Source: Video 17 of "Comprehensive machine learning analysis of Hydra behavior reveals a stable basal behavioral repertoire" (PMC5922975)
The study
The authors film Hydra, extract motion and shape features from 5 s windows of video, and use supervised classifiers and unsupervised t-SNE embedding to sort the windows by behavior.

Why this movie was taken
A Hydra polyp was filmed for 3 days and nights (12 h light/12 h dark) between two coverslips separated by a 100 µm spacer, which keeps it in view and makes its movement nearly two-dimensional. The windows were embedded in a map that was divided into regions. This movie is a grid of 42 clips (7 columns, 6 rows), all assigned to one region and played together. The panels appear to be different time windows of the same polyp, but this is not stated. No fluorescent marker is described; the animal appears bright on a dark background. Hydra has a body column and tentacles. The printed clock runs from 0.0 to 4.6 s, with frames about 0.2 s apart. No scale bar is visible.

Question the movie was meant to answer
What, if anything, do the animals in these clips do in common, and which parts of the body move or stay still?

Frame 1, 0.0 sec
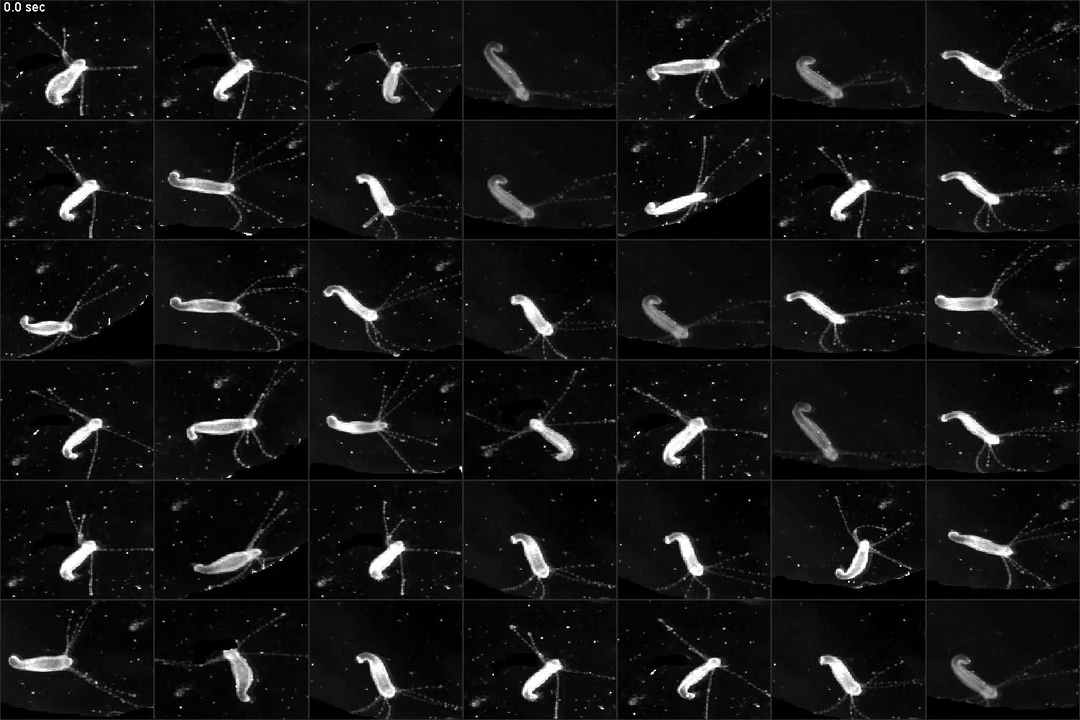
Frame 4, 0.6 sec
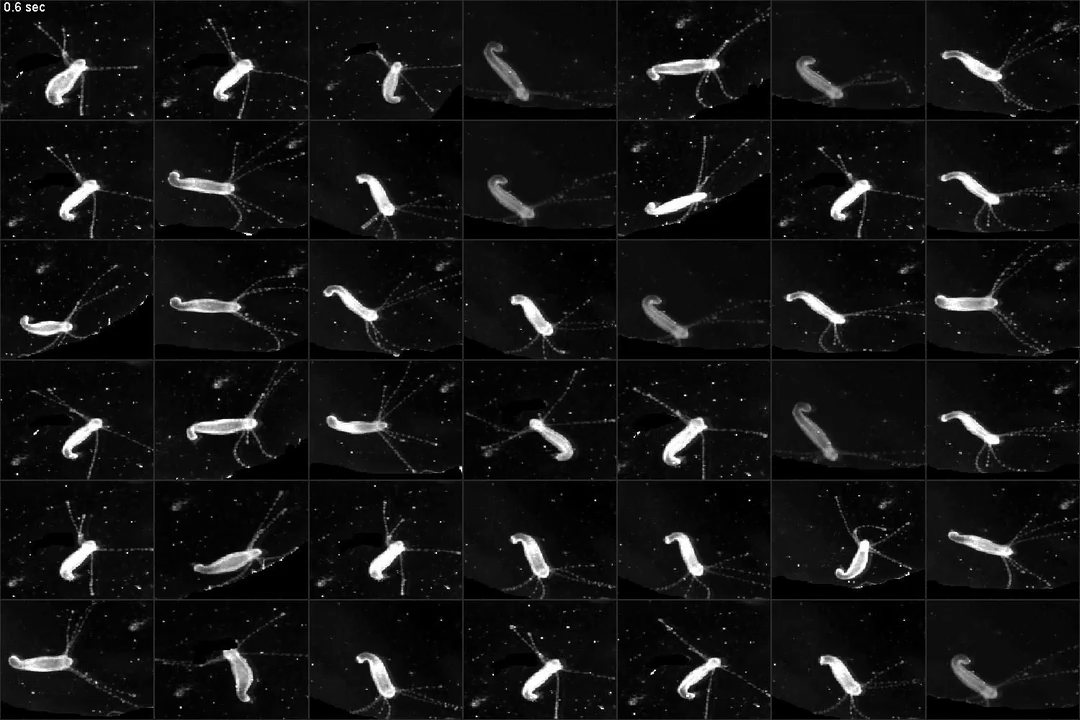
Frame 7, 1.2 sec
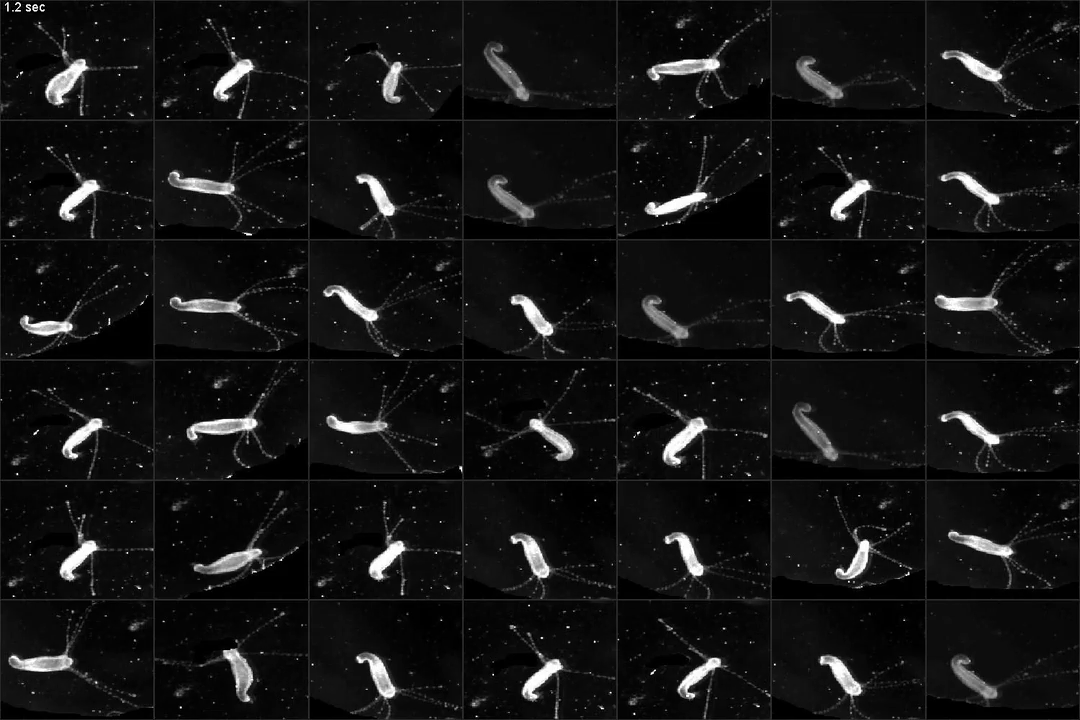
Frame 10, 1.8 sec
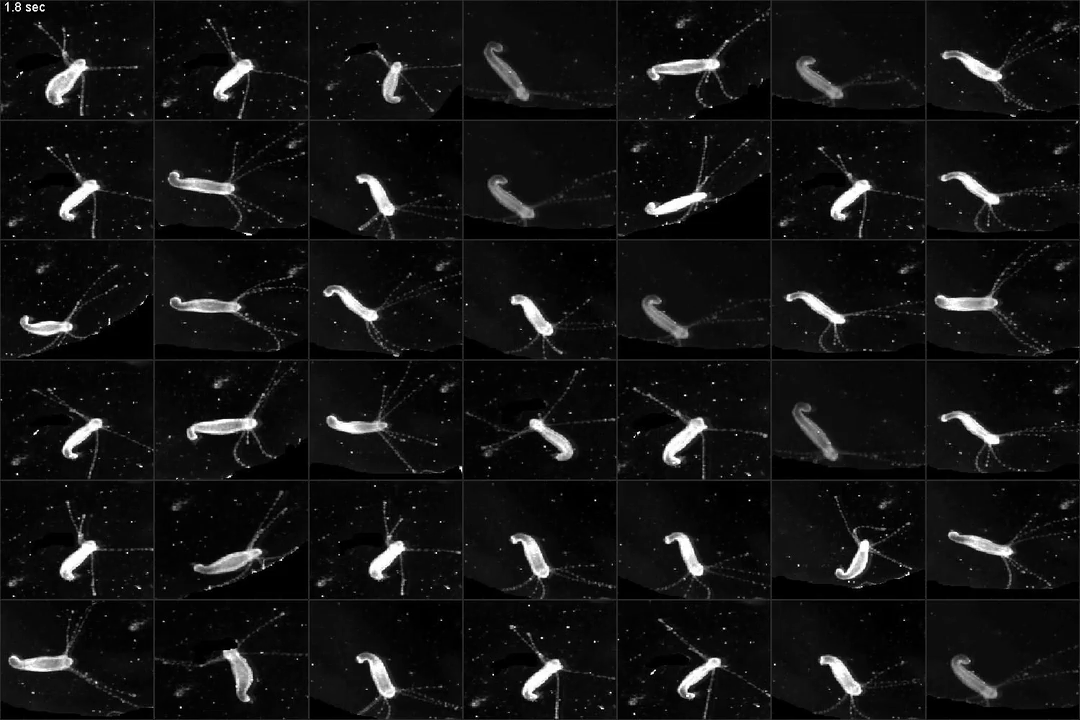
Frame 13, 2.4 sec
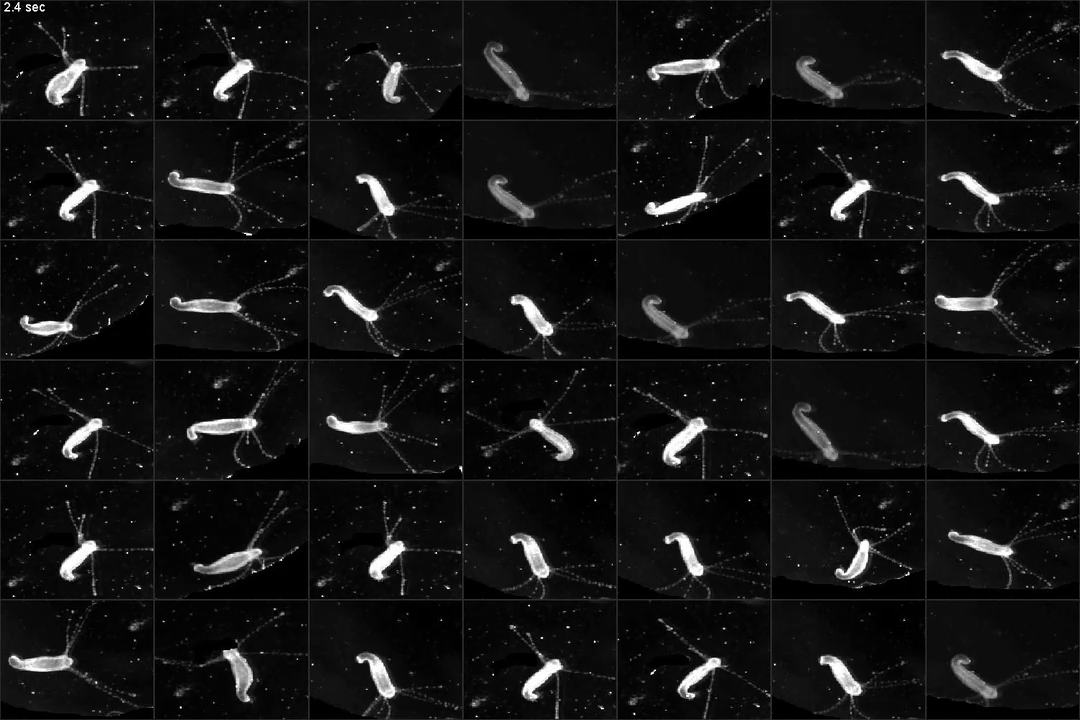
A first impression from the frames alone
Tentacles of one polyp appear to move on separate schedules while the column stays parked. Seen: single tentacles swing, unfold or narrow a loop while neighbours on the same head hold, and movement passes to other tentacles during the window; the column and foot keep their shape. Inference: each tentacle may have its own local neuromuscular drive that keeps running while column contraction is silent. Unlike a passive current or a whole-head command, this would make the tentacles a set of semi-independent effectors. The frames give movement only, so local pacemakers remain a guess.

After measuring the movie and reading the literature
Hydra tentacles can move singly, body still
In 13 of 41 measurable 4.6-second clips of a Hydra one tentacle moved while another on the same head stayed almost still and the body was parked, but the clips are too short to show whether each tentacle keeps its own timing, and in one longer clip of another animal several tentacles swing together.

The clips are too short to say whether Hydra tentacles keep separate schedules. Each lasts 4.6 s, only seven pairs of tentacles both moved enough to compare, and those pairs could not be told from random ones. The test that would settle it, long recordings with each tentacle tracked and its nerve or muscle activity imaged, cannot be run on these movies. The silent-region movie, which should have been the control, was too noisy to use.

What is seen is simpler. The body is parked: start and end outlines overlap by a median of 0.985 over 42 panels and its centre moves 0.11 px, with one exception, panel (4,7), perhaps a threshold error. Against that, 13 of 41 panels contain one track moving at least 2 px beside another moving no more than 0.6 px; the other 28 do not, and most tentacles hardly move. The panels appear to come from one polyp, so these are windows, not animals.

In three panels chosen by eye, one tentacle appears to pull in. In (3,4) its tip withdraws about 5 px in one frame and then creeps out; in (6,3) another comes in about 8 px; measured neighbours stay flat in both. In (2,3) one grows while another pulls in. The tentacles brighten as they pull in, which suggests contraction, but straightening, tilt and clipping at the panel edge are not excluded. Debris is mostly still, so flow is unlikely, although debris may be stuck. The encoder damps change late in every clip, so late stillness should not be read as a tentacle stopping.

One longer movie speaks against a purely separate account. In Video 2, another animal, one tentacle uncurls alone, but three others swing nearly together, with correlations of 0.85-0.96, recurring at about 24 s and covarying with a small body tilt. This rests on two cycles, weak autocorrelation peaks of 0.36-0.41, and a tilt measure that may include tentacle bases. By eye a further tentacle swings the opposite way.

The source paper labels this movie tentacle swaying, names individual tentacle movement, pools all tentacles into one region and sets temporal structure aside. Its figure of this experiment, Fig 5, has no tentacle measurement. The nearest paper I opened, PMC8324302, shows tentacle pulses with muscle calcium in the tentacle region during low body activity. Local tentacle pacemakers are the title subject of a 1971 paper that I could not read. The observation is real but ordinary; its cause is untested.

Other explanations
1. Each tentacle has its own pacemaker and schedule: about 25% as a contributor. For: 13 of 41 panels with mover and holder; prior work titled 'Pacemaker activity of isolated tentacles' (title only). Against: no schedule measurable in 4.6 s; within-panel pairs do not differ from random; shared swing in Video 2.

2. Head nodding, body sway or axial turn carries several tentacles together: about 50% as a contributor to slow swings. For: Video 2. Against as sole cause in Video 17: median body shift 0.11 px and flat neighbours in (3,4) and (6,3). Not tested: axial turning of the head.

3. Water flow: about 5%. Against: debris mostly still and neighbours hold. Not decisive, since debris may be stuck to glass.

4. Out-of-plane tilt, straightening, or release from the chamber edge: about 25% for any one event. For: the one-frame 5 px jump in (3,4), curved start in (6,3), edge clipping. Against: brightening and thickening in three panels.

5. Compression artefact: under 5% for the movement itself; real for the apparent late slowing.

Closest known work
Nearest opened: PMC8324302 (keyword passages). Same: tentacle pulses during low body activity, with calcium activity of ectodermal epitheliomuscular cells in the tentacle region. Differs: the passage treats the tentacle region as a whole and does not compare neighbours.

PMC7452734 (keyword passages): cites Rushforth and Burke 1971, 'Pacemaker activity of isolated tentacles'. The idea is the same by title; I could not open the 1971 paper, so what it shows is unchecked.

PMC10770230 (keyword passages): cites Han 2018 for sway; no per-tentacle timing found. PMC10942621: opened, no match for the words searched. PMC5922975 (source): names individual tentacle movement and labels this movie tentacle swaying.

Left as new: at most a count of mover-beside-holder windows (13 of 41), which is a measurement of a named behaviour, not a new one.

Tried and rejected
- Pairwise velocity correlation in Video 17: only 7 usable pairs, no conclusion.
- Angle at fixed radius: some large 'swings' in (2,3) and (3,4) were a tentacle shortening or straightening across the ring on zoom, so tip extent was measured instead; its printed thresholds jump at bead gaps, so kymographs were read by eye.
- Outside-body to body change ratio, Videos 17/16/12: 4.57, 2.65, 11.36. Video 12 is inflated by noise, so it fails as a negative control and goes against using this measure.
- Video 2: A52 and D52 locked onto static debris and B16 swapped at a crossing, so they were not used; B16 by eye mirrors another tentacle, which would count against simple in-phase motion; tipx was clipped and discarded.
- Searches found no open paper timing neighbouring tentacles. The search index is limited, so this is weak evidence of absence.

